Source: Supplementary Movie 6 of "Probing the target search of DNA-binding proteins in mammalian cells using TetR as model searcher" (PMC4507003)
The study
The authors use the bacterial repressor TetR, which has no specific sites of its own in the human genome, to study how a DNA-binding protein searches the nucleus of living human osteosarcoma (U2OS) cells carrying an inserted array of its target sequence, tetO.

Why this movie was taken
It is a photobleaching (FRAP) test, a population-level check on single-molecule tracking. The grey signal is TetR fused to GFP. Three columns are labelled Nucleus, Nucleus + Dox and Cytoplasm; doxycycline (Dox) lowers TetR's affinity for DNA. White ellipses in the last frame mark the bleached regions. The top row appears to be the running recording; the lower row is black and labelled "Before FRAP" in the first frame, and shows images labelled "After FRAP" in the last. A millisecond clock is printed in the cytoplasm column, from about 19 (hard to read) to 1783 ms; whether it applies to the other columns is not stated. The scale bar length and exact U2OS line are not given here.

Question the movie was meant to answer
How does TetR-GFP fluorescence in a bleached spot change over time in each of the three conditions?

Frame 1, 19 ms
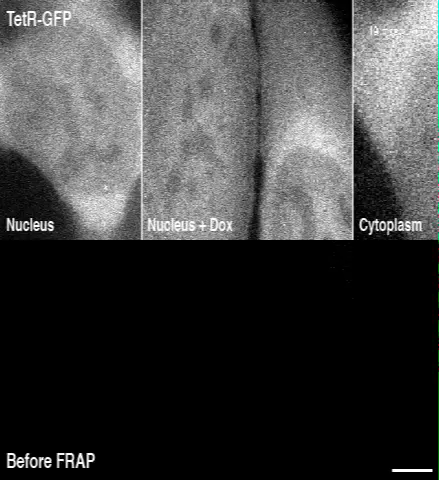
TetR-GFP is at its unbleached steady state, spread through both nucleus and cytoplasm of these U2OS cells. TetR is a bacterial repressor that binds tetO as a dimer. Human chromatin has no specific sites for it outside the inserted array, so a nuclear molecule should alternate between free diffusion and brief, nonspecific contacts with DNA. In keeping with that, the nuclear signal is mostly diffuse. One small bright focus sits at the rim of the untreated nucleus. A tetO array filled with TetR-GFP would look like this, although an aggregate or an autofluorescent granule could too.

The untreated nucleus is clearly dimmer than its adjacent cytoplasm, by about a quarter, so chromatin binding is not concentrating TetR strongly there, although cell thickness also affects brightness. Darker patches inside the nuclei are probably nucleoli or other dense regions that hold less of the protein. With doxycycline the nuclear pattern looks broadly similar; a still image shows where TetR is, not how long each molecule stays bound.

Bleaching will expose that exchange. Destroying GFP fluorescence in a small region leaves recovery dependent on unbleached TetR moving in. DNA contacts should slow this in the untreated nucleus, doxycycline should weaken that brake, and the cytoplasm offers a comparison without chromatin. No bleached spot is visible yet in any of the three conditions.

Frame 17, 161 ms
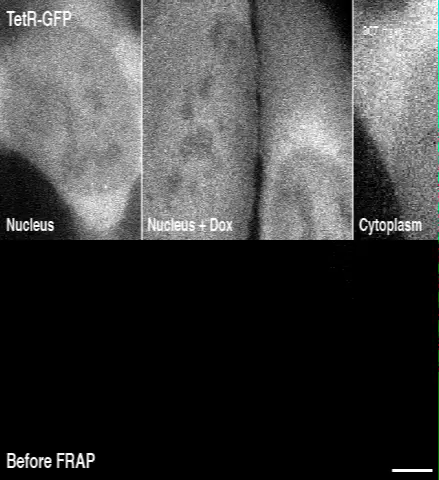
TetR-GFP stays at steady state in all three conditions, with no bleached spot distinguishable from the noise as the printed clock advances to about 307 ms. The nuclei keep their brightness relative to the surrounding cytoplasm, so imaging alone is not visibly depleting fluorescence. That gives a stable baseline for judging recovery.

A steady pattern does not mean the molecules are still. Individual TetR molecules are probably moving and touching DNA throughout, but equal numbers enter and leave each region, so the exchange is invisible until some of them are bleached.

The darker nuclear patches hold their positions while the grain around them flickers, so they are real structures that barely move on this timescale. They persist with doxycycline too, which fits nucleoli or other dense domains leaving less room for TetR, rather than a pattern set mainly by its DNA affinity, though these images cannot prove that.

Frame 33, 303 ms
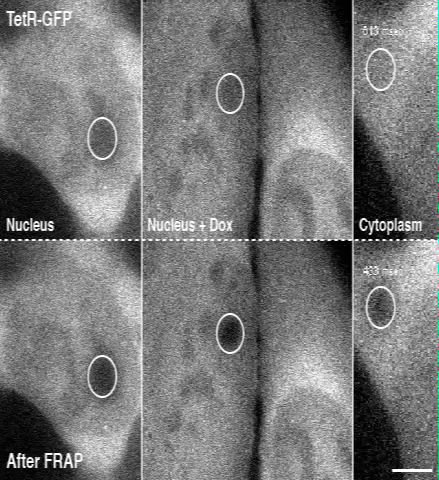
The laser has now destroyed GFP fluorescence in one spot per condition, and TetR-GFP is refilling all three. A flash that saturates the whole image marks the bleach, between 379 and 433 ms on the printed clock. The protein itself stays, so the returning signal is mostly unbleached TetR moving in from nearby as bleached molecules move out.

In the first image after the flash (433 ms) the spots are similarly deep: about 37% of the pre-bleach signal remains in the untreated nucleus, 33% with doxycycline and 43% in the cytoplasm. By about 600 ms they have reached roughly 56%, 66% and 71%. The cytoplasmic spot already looks merged with its grainy surroundings but is still some 15% below them. The doxycycline-treated spot, the darkest at the start, has regained about half of what it lost, and the untreated spot only about a third.

The order fits chromatin contacts slowing TetR and doxycycline weakening them. Depths this close cannot explain it alone, though local geometry, magnification and cell differences could contribute. Substantial nuclear recovery this soon shows that much of the TetR there is mobile, with most DNA contacts brief.

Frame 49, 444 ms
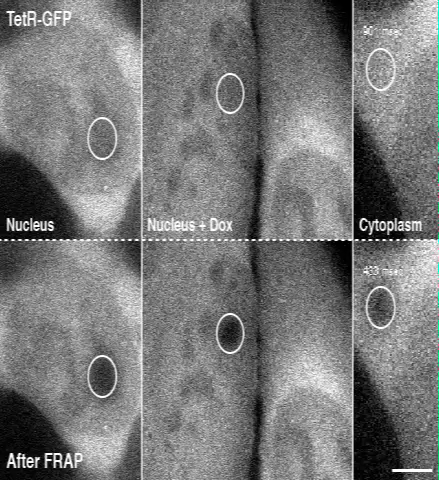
TetR-GFP keeps refilling the bleached regions, more slowly as bleached and unbleached molecules mix and the concentration difference driving net exchange shrinks. Between 613 and 901 ms on the printed clock the untreated spot rises from about 56% to 70% of its pre-bleach signal, the doxycycline-treated one from 66% to 79% and the cytoplasmic one from 71% to 84%.

The conditions therefore stay in the same order. The cytoplasmic spot is now within about 4% of the cytoplasm around it. The doxycycline-treated spot is still some 13% below its neighbourhood, which its grain and the dim strip beside the cell edge tend to hide. The untreated spot remains nearly 20% below the nucleoplasm around it, inside a shallow dim halo that reaches beyond the outline. That halo is what diffusion should leave as bleached TetR spreads outward, and the continued filling argues against a large fraction of TetR staying fixed on chromatin for half a second.

The lingering nuclear deficit fits DNA contacts slowing TetR, though local geometry could contribute. The dark nuclear patches outside the spots do not fill in, consistent with lasting partial exclusion of TetR.

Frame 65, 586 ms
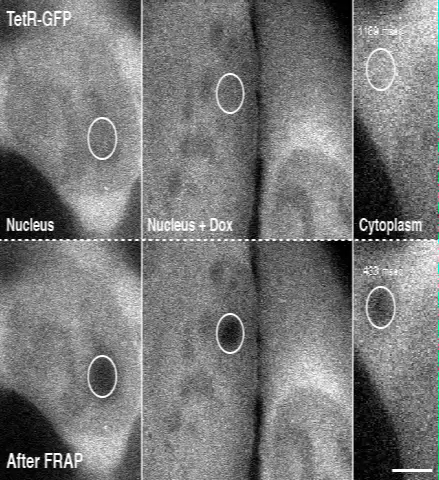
TetR-GFP is nearing balance in the cytoplasm but is still refilling the nuclear spots. From 901 to about 1189 ms on the printed clock the cytoplasmic spot comes within about 3% of its surroundings, so inward and outward fluxes there nearly cancel. The doxycycline-treated spot climbs from about 79% to 85% of its pre-bleach signal, some 6% short of its neighbourhood.

The untreated nucleus lags behind both. Its spot rises from about 70% to 77%, still some 12% below the nucleoplasm around it, a difference that the grain of single frames largely conceals. No sharp dark core remains, because the deficit has spread into the surrounding nucleoplasm as its centre filled.

Three-quarters of a second after the retained post-bleach image, a slow tail like this could come from diffusion that repeated short DNA contacts slow down, or from a minority of TetR released from chromatin over about a second. Brightness alone does not separate them. Doxycycline's effect is visible both in the early refilling and in how much deficit remains now.

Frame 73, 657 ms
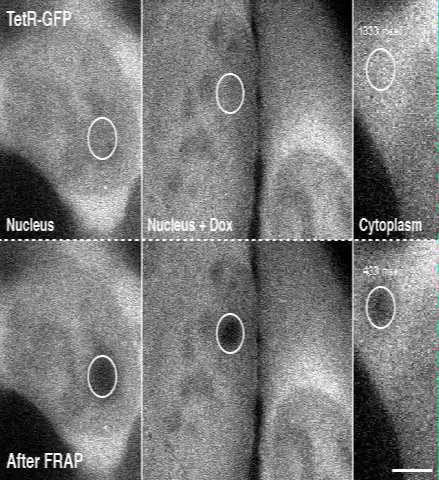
TetR-GFP continues to enter the untreated spot slowly, while the cytoplasmic spot has settled to within about 1% of its surroundings. From 1189 to 1333 ms on the printed clock the untreated spot gains only about two percentage points, to 79% of its pre-bleach signal. The doxycycline-treated spot is near 88%, about 5% below its neighbourhood. Gains this small are hidden by the grain of any one frame but show when the whole spot is averaged.

If that clock applies to every column, 900 ms have passed since the retained post-bleach image, and the untreated nucleus is still about 11% short of local mixing. Its long tail is compatible with diffusion slowed by many brief DNA contacts, and a fraction of TetR leaving DNA over about a second would contribute to it in the same direction.

The refilling TetR probably came mostly from the same compartment. A TetR-GFP dimer, at roughly 100 kDa, is above the 40-60 kDa often quoted as the effective limit for passive passage through nuclear pores (PMC9437005), so it should cross far more slowly than it diffuses within the nucleus. The steady step in brightness between the nucleus and perinuclear cytoplasm of the cell next to the doxycycline-treated nucleus is compatible with this, although cell thickness and steady two-way exchange could also maintain it.

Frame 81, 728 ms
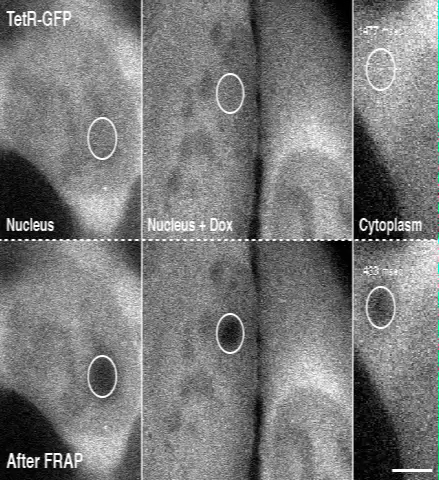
TetR-GFP goes on filling the untreated spot slowly from 1333 to 1477 ms on the printed clock, while the cytoplasmic spot stays matched to its surroundings. The untreated spot is now near 80% of its pre-bleach signal and about 9% below the nucleoplasm beside it. The doxycycline-treated spot, near 87%, is within about 4% of its neighbourhood and barely changes.

Just over a second after the retained post-bleach image, if the clock applies to every column, the untreated nucleus is thus still exchanging bleached for fluorescent TetR. Short nonspecific contacts can stretch a recovery in this way without any molecule being held for a second, because each one binds and releases many times on its way in. In living E. coli, DNA-binding proteins of many kinds spend most of their search time in such short-lived contacts, which slow them markedly (PMC8022225).

A rarer, long-bound fraction could be part of the tail as well. Bulk recovery reports the average behaviour of all the molecules, which is why it complements tracking of single ones.

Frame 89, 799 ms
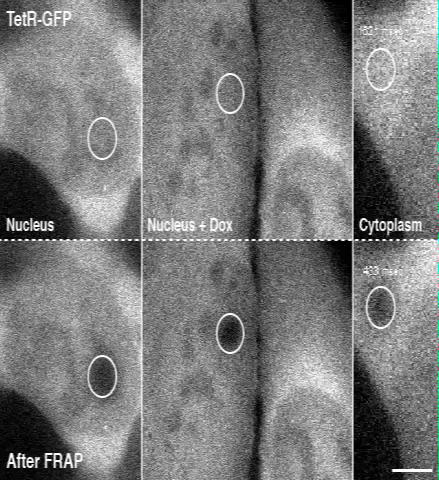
TetR-GFP is still slowly refilling the untreated spot from 1477 to about 1621 ms on the printed clock, bringing it from about 80% to 83% of its pre-bleach signal. The doxycycline-treated spot holds near 88%, and the cytoplasmic spot is level with its surroundings. Nearly 1.2 s after the retained post-bleach image, if the clock applies to every column, only the untreated nucleus keeps a deficit of about 8% relative to its neighbourhood, broad and shallow rather than sharp.

The absence of a small, lasting dark focus inside the spot also fits a region where TetR meets only nonspecific DNA. At a tetO array, tight specific binding would be expected to hold bleached TetR in place and delay its replacement. The one bright focus at this nucleus's rim, the best candidate for an array here, lies outside the bleached region. Exchange in the spot therefore probably reports TetR's search across ordinary chromatin rather than its release from its target.

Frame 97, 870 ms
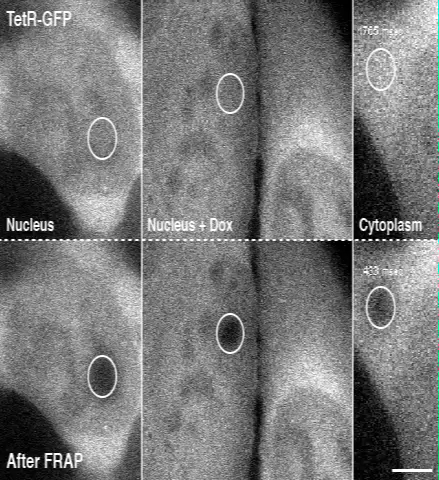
TetR-GFP in the cytoplasm is fully mixed again across the bleached region by 1765 ms on the printed clock, and the doxycycline-treated spot is within about 4% of its neighbourhood. The untreated spot has crept up to about 84% of its pre-bleach signal and is still about 5% dimmer than the nucleoplasm beside it, 1.3 s after the retained post-bleach image if the clock applies throughout.

The untreated nucleus is therefore approaching the same kind of end state as the cytoplasm, which has no chromatin, but more slowly. This suggests that nonspecific DNA contacts mainly slow TetR's exchange without trapping a large immobile pool, and that doxycycline changes how quickly the spot refills more than how completely it does so.

The nucleoplasm around the untreated spot supports this. At two to three spot radii it has dimmed from about 3% to nearly 6% below its pre-bleach level while the spot itself brightened, so bleached TetR has moved outward. Local matching is not full return to the pre-bleach level, because bleaching also removed some fluorescent TetR from the shared pool.

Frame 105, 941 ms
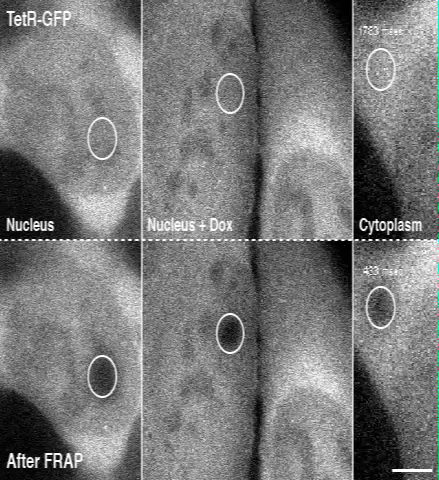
TetR-GFP rises only slightly further in the nuclei. The untreated spot reaches about 85% of its pre-bleach signal, still some 5% below the nucleoplasm beside it, and the doxycycline-treated spot about 90%, some 4% below. The cytoplasmic recording ends one frame into this interval: its clock stops at 1783 ms and its noise pattern no longer changes, so its apparent steadiness from here on says nothing about TetR.

If the nuclear recordings share the same frame interval, they now reach roughly 1.5 s after the retained post-bleach image. The remaining differences are small, and the slow approach in the untreated nucleus leaves room for only a limited chromatin-bound pool that exchanges over a second or more. The dark nuclear patches also persist beside the refilled spots. Free exchange would erase a bleach mark but not these patches, if they are nucleoli or dense domains that keep TetR's steady-state concentration lower, as seems probable.

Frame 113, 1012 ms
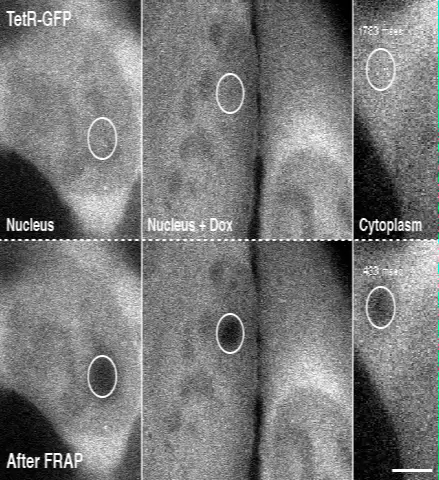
TetR-GFP in the untreated nucleus gains perhaps two percentage points more, reaching about 87% of the pre-bleach signal and 95% of the nucleoplasm around it. The doxycycline-treated spot, near 91%, is within 3% of its surroundings. If the nuclear recordings share the earlier frame interval, this is about 1.6 s after the retained post-bleach image. The cytoplasmic recording is still frozen at 1783 ms and adds no evidence.

A tail this gradual belongs to the same process as the early refilling, since diffusion itself slows as gradients flatten. If nonspecific contacts are short compared with the time TetR takes to cross the spot, each molecule would bind and release many times on the way in, and binding would appear as slower effective diffusion rather than as a separate slow phase. In that regime, FRAP reports the balance between bound and free TetR but cannot by itself give the duration of one DNA contact, which is where single-molecule tracking is needed.

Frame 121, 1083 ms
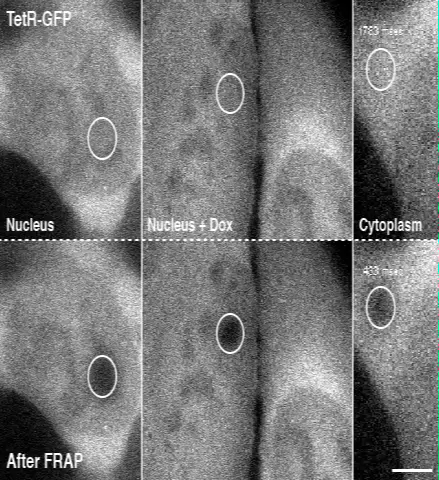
TetR-GFP shows almost no net change in either nucleus over this interval. The untreated spot sits about 4% and the doxycycline-treated spot about 3% below their surroundings, about 1.8 s after the retained post-bleach image if the nuclear recordings share the earlier frame interval. The cytoplasmic recording remains frozen.

The small bright focus at the rim of the untreated nucleus gives a useful contrast. It lies just inside the border with the bright cytoplasm, keeps its place, and has stayed about 1.3 times as bright as the nucleoplasm beside it since before the bleach. A single compact focus is how TetR-GFP bound at an inserted tetO array appears in these cells, so an array at the nuclear periphery is a reasonable reading. An aggregate or an autofluorescent vesicle would look much the same, and no second marker identifies it. The bleached nucleoplasm behaves differently, having lost its sharp mark and kept no fixed imprint. Most nuclear TetR therefore appears mobile, probably searching chromatin through repeated brief contacts.

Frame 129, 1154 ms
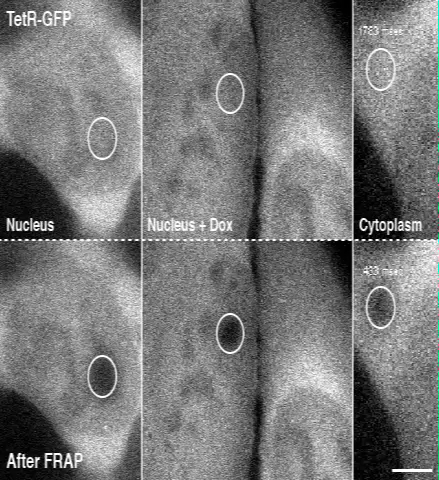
TetR-GFP shows no resolvable net change in either nucleus over this interval. Both spots are within about 3% of the nucleoplasm beside them, about 1.9 s after the retained post-bleach image if the nuclear recordings share the earlier frame interval. The cytoplasmic recording is still frozen.

What has accumulated is a full recovery curve for the untreated nucleus: a fast first half within about 0.3 s, then a tail lasting well over a second. A tail does not by itself mean slow release from DNA. Spreading of the measured bleach mark by diffusion at one effective rate reproduces both the fast part and the tail to within a few percent, so brief contacts that simply slow diffusion suffice, and a small slowly released pool is allowed but not required.

Spot size would decide between them. For molecules that move by diffusion slowed by brief binding, refilling time should grow with roughly the square of the spot's width; if release from DNA were the slow step, it would depend little on spot size. This movie tests only one size per condition, and without the scale bar length the rate cannot be turned into a diffusion coefficient.

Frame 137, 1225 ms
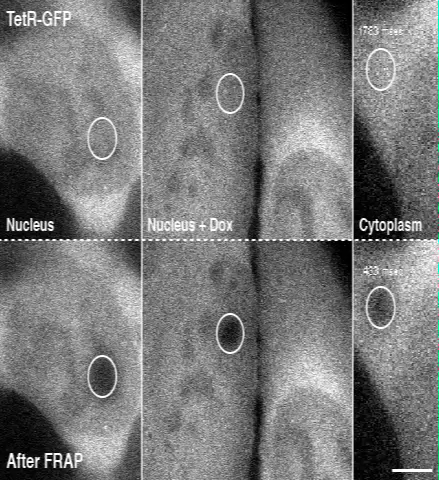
TetR-GFP has nearly levelled off in both nuclei. The untreated spot is at about 89% of its pre-bleach signal and the doxycycline-treated one at about 91%, each within 3% of the adjacent nucleoplasm, about 2 s after the retained post-bleach image if the nuclear recordings share the earlier frame interval. The cytoplasmic recording is still frozen.

One other source of the early refilling deserves mention. Some GFP molecules driven dark by light are known to switch back on without moving, over about seconds, and this can add a false fast component to recovery (PMC4169462). It could be part of the early phase here. It cannot explain most of the recovery in the untreated nucleus, because switching in place would brighten the spot without moving the deficit. Instead, while the spot's own deficit shrank from over half of its signal to about a tenth, roughly 60% of the fluorescence missing from the whole nucleus just after the bleach is still missing, now spread thinly. Bleached TetR has therefore moved outward as fluorescent TetR moved in. The vanished remainder could be reactivated GFP or exchange above and below the focal plane. Bleaching fixed cells, where TetR cannot diffuse, would measure the switching contribution.

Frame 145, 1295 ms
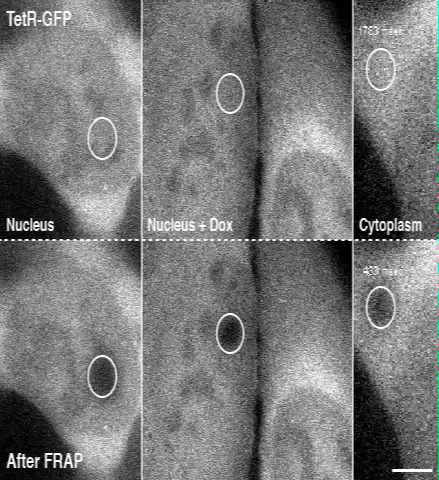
TetR-GFP shows no net change in either nuclear recording. The bleached regions stay within a few percent of their surroundings about 2.2 s after the retained post-bleach image, if the earlier frame interval still applies. The cytoplasmic recording is still frozen. Inward and outward exchange of TetR is presumably now balanced, and any pool still being released is too small to see.

The doxycycline column needs some caution. The neighbouring cell has a clear step in TetR between perinuclear cytoplasm and nucleus, whereas the bleached cell shows only a faint curved line, on the side away from the spot, that could be its nuclear border. Several dim bodies lie beyond that line, resembling the dim bodies in the untreated nucleus, so nucleoli are the likeliest reading, though organelles could also exclude TetR. No border is visible between these bodies and the spot, and that the spot is nuclear rests mainly on the column label. Fast early refilling there fits weakened DNA contacts, but attributing it to doxycycline would require confirmed nuclear spots and recovery curves from many cells.

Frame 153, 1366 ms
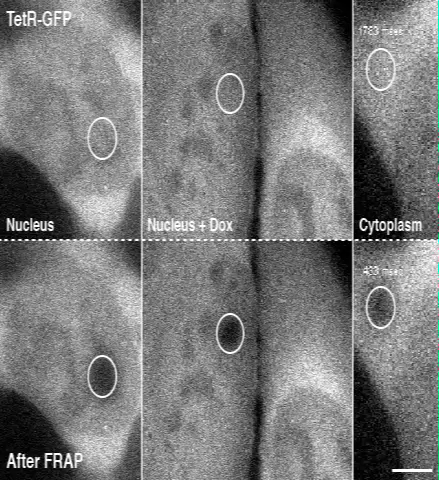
TetR-GFP shows no net change in either nuclear recording. The refilled regions are within about 3% of their surroundings, about 2.3 s after the retained post-bleach image if the earlier frame interval applies. The cytoplasmic recording is still frozen.

The neighbour of the doxycycline-treated cell serves as a built-in control. A dark gap separates the two cells, and TetR-GFP, a protein with no known route between them, should not cross it, so the neighbour's pool took no part in the refilling. Its cytoplasm and nucleus have lost only about 1-2% of their signal since before the bleach, so imaging itself has drained little. The roughly 10% by which both spots remain below their own pre-bleach level is therefore mostly bleached TetR now shared with the surrounding pool. The near-steady signal in the treated cell reflects balanced exchange within that pool, rather than continued recovery hidden by steady fading.

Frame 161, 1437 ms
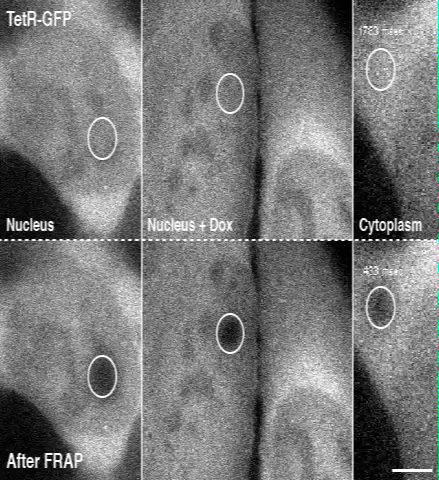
TetR-GFP shows no net change in either nuclear recording. The refilled regions still match their surroundings, about 2.5 s after the retained post-bleach image if the earlier frame interval applies, and the cytoplasmic recording is still frozen.

Local geometry also bears on how the early refilling is read. The doxycycline-treated spot lies close to the cell margin, where TetR-GFP is steadily dimmer toward the dark gap, probably because the cell thins there. That gradient is also present in the retained post-bleach image and does not fill in, so it looks like cell shape rather than unfinished recovery. A nearby margin closes off one side as a source of fluorescent TetR and should, if anything, slow refilling. The quick early recovery there is therefore unlikely to come from a favourable position, which leaves weaker DNA contacts as a reasonable explanation, although the untreated spot also lies toward its nuclear edge and the bleach depths differ.

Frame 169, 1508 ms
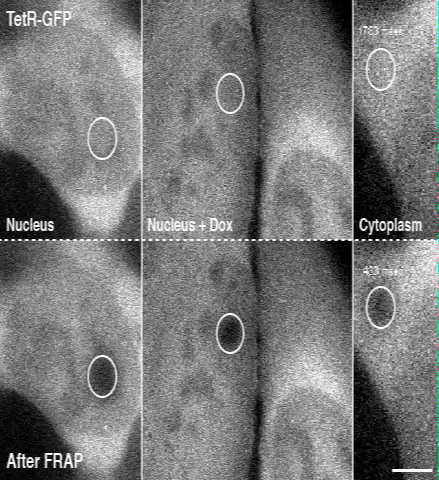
TetR-GFP shows no net change in either nuclear recording. The refilled regions differ from their surroundings by no more than the grain's flicker, about 2.6 s after the retained post-bleach image if the earlier frame interval applies. The cytoplasmic recording is still frozen.

The neighbour of the doxycycline-treated cell offers firmer evidence on where TetR is partly excluded. Its nucleus has a clear outline, and the dim, rounded domain inside that outline keeps its place, so this one is very probably a nucleolus, unlike the ambiguous patches in the bleached cell. If the neighbour received doxycycline too, as cells in the same dish would, the domain excludes TetR even when DNA affinity is lowered. That suggests dense packing or a lack of binding partners rather than weak DNA binding alone. The domain is still brighter than the gap between the cells, so some TetR may enter it, although out-of-focus light could contribute.

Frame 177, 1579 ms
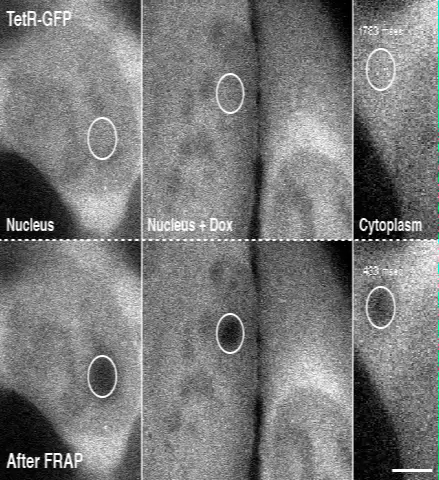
TetR-GFP shows no net change in either nuclear recording: only the grain flickers, and the refilled regions are within a few percent of their surroundings about 2.8 s after the retained post-bleach image, if the earlier frame interval applies. The cytoplasmic recording is still frozen.

The retained images add a caution about doxycycline. Faster TetR should exchange more during the bleach itself, leaving a shallower, more blurred spot. The cytoplasmic spot, with 43% of its signal left against 37% in the untreated nucleus, fits that rule weakly. The doxycycline-treated spot, with 33% left, was the darkest, the opposite of what weaker DNA contacts alone predict, and its halo was no wider than the untreated one. Bleach strength, local cell thickness or the delay before that image probably differed a little between recordings. These differences are too small to account for the faster refilling that followed, since the doxycycline-treated spot overtook the untreated one from a lower start. TetR refills all three regions and leaves no visible trapped pool, consistent with mostly brief contacts on chromatin.

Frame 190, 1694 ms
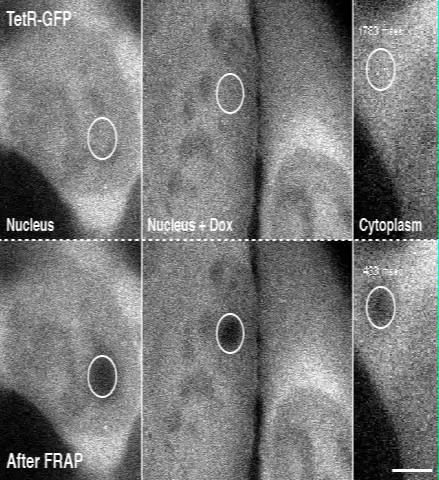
TetR-GFP shows no net change in either nuclear recording. Both refilled regions are at about 91% of their pre-bleach signal and within 2% of their surroundings about 3 s after the retained post-bleach image, if the earlier frame interval applies, and the cytoplasmic recording is still frozen at 1783 ms.

Taken together, the three recordings show TetR replacing half of the recoverable signal in about 0.13-0.15 s in the cytoplasm and with doxycycline, and in about 0.25-0.3 s in the untreated nucleus, which then needed most of another second or two to finish. No lasting core of bleached protein remained. For a searching protein, that mobility matters: a molecule held for seconds at each nonspecific site would sample little of the genome, whereas one that binds briefly and diffuses away can test many places. The slower untreated nucleus is what DNA contacts acting as a brake would produce. Whether doxycycline released that brake remains unproven from one cell per condition, with the treated spot's nuclear position resting mainly on its label. Rare long contacts could also be hidden in the slow tail.

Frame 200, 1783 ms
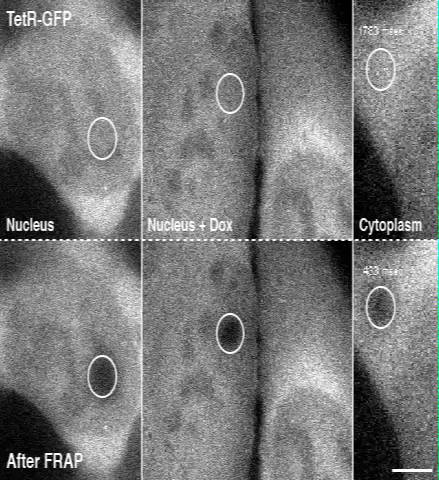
TetR-GFP shows no further net change in either nuclear recording as the movie ends. Both refilled regions are close to 91-92% of their pre-bleach signal and within about 3% of their surroundings about 3.2 s after the retained post-bleach image, if the earlier frame interval applies, and the cytoplasmic recording is still frozen.

One molecular point bears on what doxycycline can do here. In structural work, tetracycline binding increases the separation of the TetR dimer's two DNA-binding domains, and this abolishes binding to tetO (PMC7102968). Nonspecific contacts probably rely more on charge attraction to the DNA backbone and could weaken less. With no array focus inside the bleached spots, any doxycycline effect on recovery would have to act on those weaker contacts. Similar end states with and without it are then expected, and the difference should lie in rate: the treated spot refilled about twice as fast. One cell per condition cannot prove that the drug was the cause. The firm result is that most TetR remains mobile in both cases.

